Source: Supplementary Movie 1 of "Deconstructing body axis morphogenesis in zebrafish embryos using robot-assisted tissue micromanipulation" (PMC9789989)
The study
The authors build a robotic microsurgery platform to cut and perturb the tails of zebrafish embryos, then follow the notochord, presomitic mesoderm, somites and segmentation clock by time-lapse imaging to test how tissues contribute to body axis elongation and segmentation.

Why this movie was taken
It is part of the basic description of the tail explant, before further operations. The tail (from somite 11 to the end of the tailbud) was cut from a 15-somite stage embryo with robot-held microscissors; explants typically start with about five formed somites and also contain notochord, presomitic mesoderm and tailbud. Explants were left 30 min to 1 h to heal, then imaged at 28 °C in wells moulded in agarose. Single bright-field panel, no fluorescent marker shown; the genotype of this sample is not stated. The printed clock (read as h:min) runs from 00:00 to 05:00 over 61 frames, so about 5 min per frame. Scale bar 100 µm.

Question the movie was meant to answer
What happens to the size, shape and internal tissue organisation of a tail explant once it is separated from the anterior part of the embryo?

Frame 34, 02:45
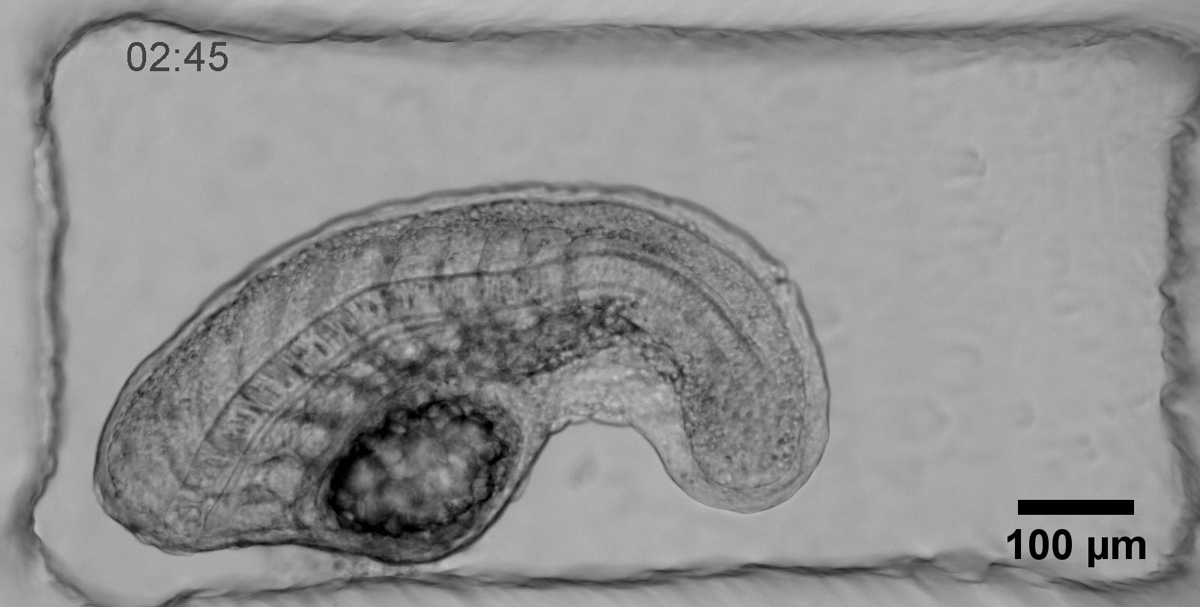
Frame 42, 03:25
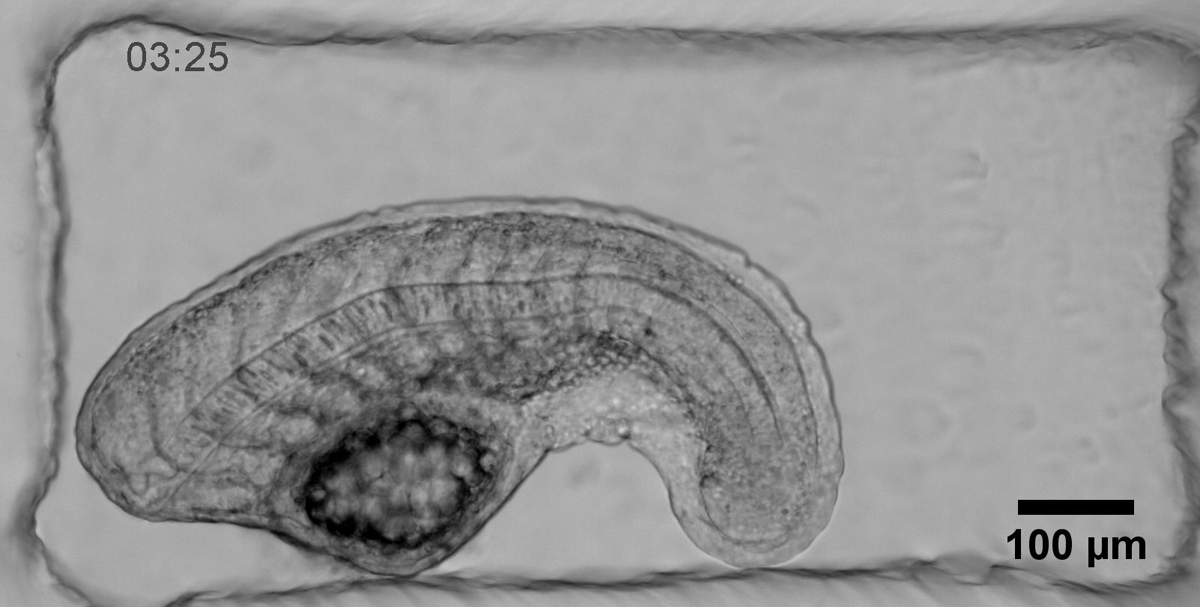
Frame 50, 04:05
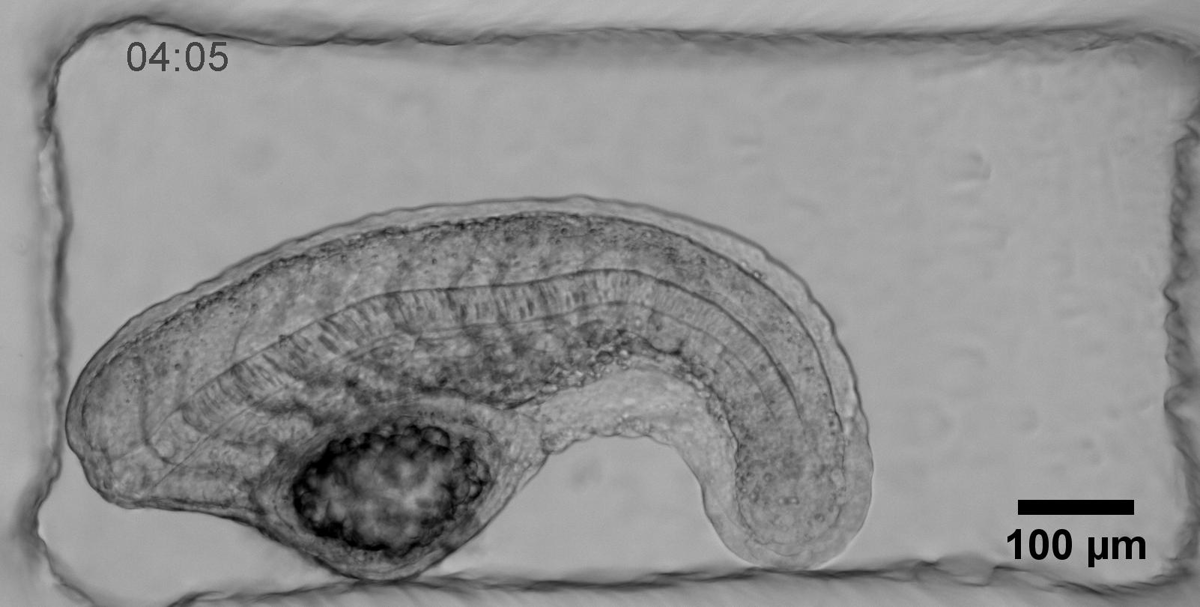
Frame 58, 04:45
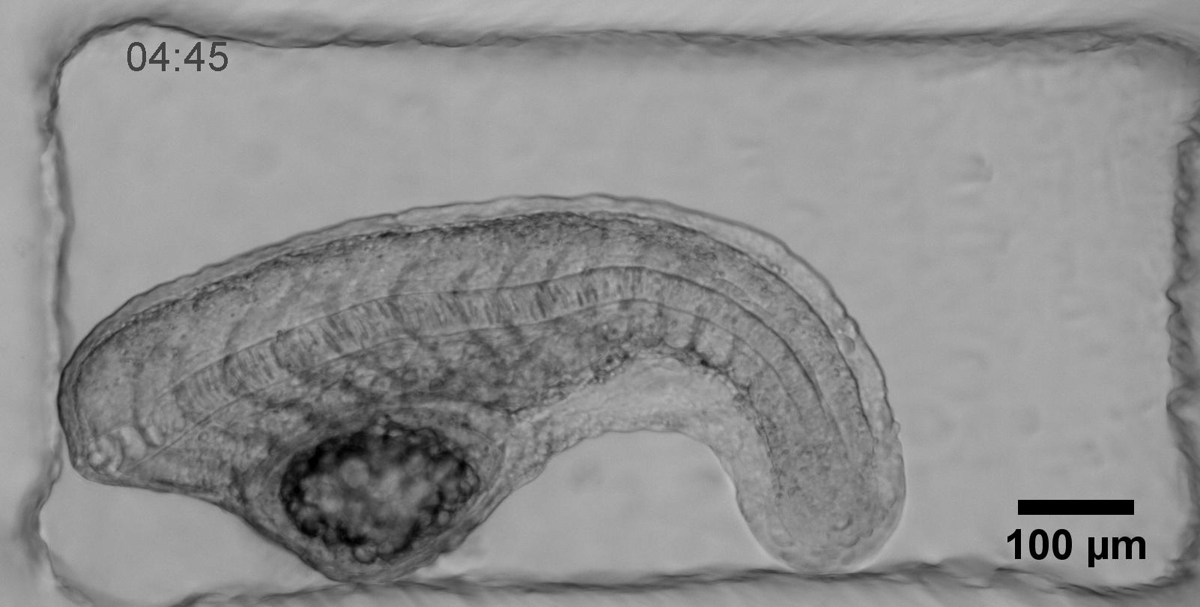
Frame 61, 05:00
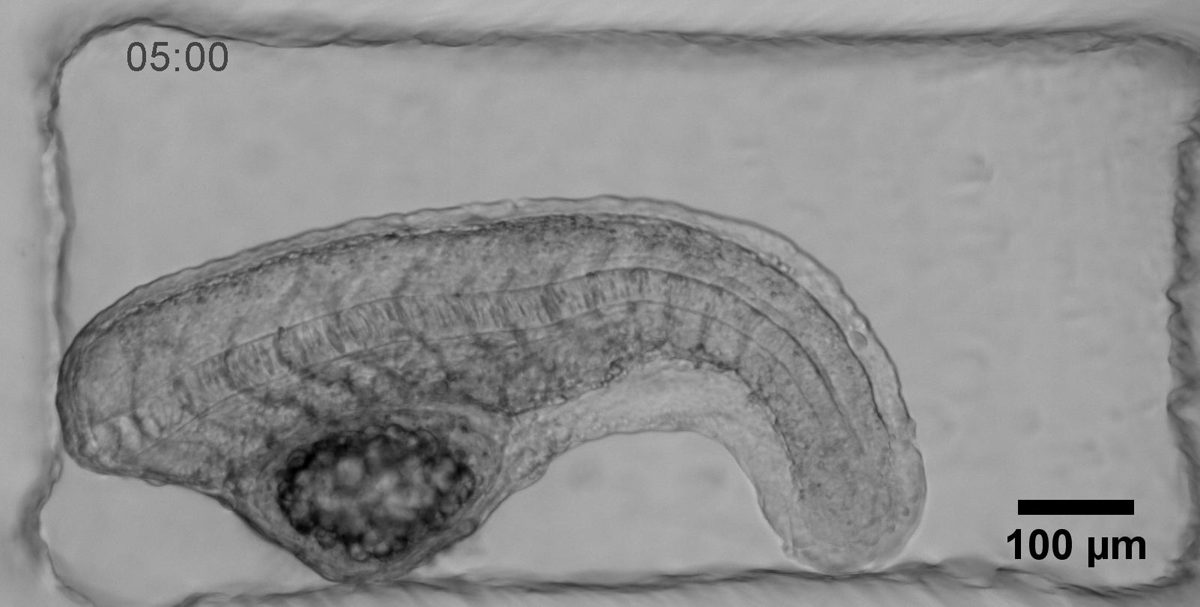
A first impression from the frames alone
The dorsal skin becomes wavy while the tail is elongating. Frames: the dorsal outline is smooth early. From about 02:40 it lifts off the axis and becomes scalloped, with a small kink near the bend from 02:40 and ripples toward the tail tip that remain at 05:00. Knowledge: the early median fin fold is epidermis raised over matrix, and lengthening tissue beneath should pull skin taut. Inference: there seems to be more skin than underlying axis on the convex side. Unbending would shorten that side, so the healed epidermis could buckle. Alternatives are local skin growth, individual fin-fold cells rounding up, or fluid and matrix separating skin from axis. The notes treat the rim only as fin fold and do not explain the waviness.

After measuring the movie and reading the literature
Fin skin on one cut tail becomes notched
In one cut-off zebrafish tail, the clear skin fold forming along the back became notched at three places, and the notches did not draw together as the tail unbent, which gives no support to the idea that slack skin was buckling; the cause was not tested.

The tests that would name a cause are missing: no membrane label, no matched intact tails, no explants held straight. What follows is one explant, and its cause is untested.

The clear fold along the back does become notched. Three of three notches followed by eye persist and keep their order as the tissue moves. For one of three the onset is caught: a dark cusp with bright granules opens between frames 31 and 32, a single five-minute step. The others are clear by frames 40 and 44. Granules lie under two of the three. Automatic outlining gives weak support: ripple in the bend is 0.59 um in frames 16-25, 0.84 um in 41-50 and 0.61 um in 51-61. It was already rising, to 0.71 um, before the first notch, and notch count and excess length did not change. Those metrics miss notches that the eye sees, so the case rests on the images. The well edge does not roughen in the same way.

The first reader proposed that unbending leaves surplus skin that buckles. The bend opens from the first frames (fitted radius about 109 to 228 um), long before the notches. The one outer pair that could be followed does not draw together: about 78 um at frame 40 and 88 um at frame 53 (eye-read). Ripple falls while unbending continues, and the concave ventral rim also looks uneven. Slack stored earlier and released suddenly is not excluded, so the idea is unsupported but not refuted.

Two readings are close. One is cell-scale relief in a forming fin fold: in intact embryos basal epidermal cells crowd into the midline and keep changing shape at this stage (PMC5773182). Against it, such ridge cells flatten by 30 hours (PMC4302845), yet a later explant in Movie 2 still has scallops. The other is an effect of explantation: Supplementary Fig. 5b shows a scalloped explant fold beside a smoother intact tail, and one intact tail at 5 h looks smooth at low resolution. Explants also end shorter than intact tails. These are single, unmatched images.

Passages read in the paper treat notochord buckling and skin healing, not skin outline; Figs 3-5 and Suppl. Fig. 7 were not opened. Ragged or ruffled fins are known in mutants (PMC2855323). I score this as a real, modest, visible but unexplained feature of one movie, with the proposed mechanism not supported.

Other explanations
1) Explant-specific excess or poorly tensioned skin, about 35%. For: explants end shorter than intact tails; Suppl. Fig. 5b, 1 explant scalloped and 1 intact tail much smoother; 1 intact 5-h tail in Fig. 1f smooth at low resolution; scallops in older Movie 2. Against: single images, unmatched lighting and mounting; no counts; focal onset at 1 of 3 notches.
2) Skin slack from unbending buckles (first reader), about 20%. For: bend radius about doubles; scallops mainly on the convex side in the Suppl. Fig. 5b explant; rms ripple and radius do both rise up to about f45. Against: unbending runs from the first frames, long before notches; the one outer pair goes from 78 to 88 um instead of shortening; ripple falls to 0.61 um while unbending continues; the concave ventral rim also looks uneven at f37-43 (eye only). Not refuted: slack stored before f32 and released there.
3) Focus, lighting, drift or compression as the whole cause, about 5%. Notches persist and move with tissue; well edge does not roughen. Focus shifts do make the amplitude uncertain.

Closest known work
Nearest, opened in passages: PMC5773182, live imaging of intact zebrafish in which basal epidermal cells gather at the midline and form the fin fold at 18-24 somites. Same tissue and overlapping stage; it uses intact embryos, and no scalloped rim appeared in the passages read. What is left as new is only that the fold of an isolated tail becomes notched, without a cause.
PMC4302845 (opened, passages): fin ridge from 16 hpf, distal basal cells tall at 20 hpf then flat, space opening 20-30 hpf; not explants.
PMC2855323 (opened, passages): ragged fins in laminin/integrin mutants from about 30 hpf, ruffled fins in furin mutants; later and genetic.
PMC9789989 (source, opened by keyword): notochord buckling, not skin.
Seen in search only: PMC8327291, PMC11829759, PMC4482254, PMC4032342.

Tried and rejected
Outline traces in a check (locked onto the well edge; kept only as an edge control), a check (lost most frames), a check (merged with the well) and a check (caught a fixed background blob, excluded) were not used as skin evidence. Notch count, excess length and autocorrelation in a check missed notches visible by eye, so they are reported but not counted as negative evidence. Literature searches returned no paper whose title or opening describes a scalloped fin fold in explants.

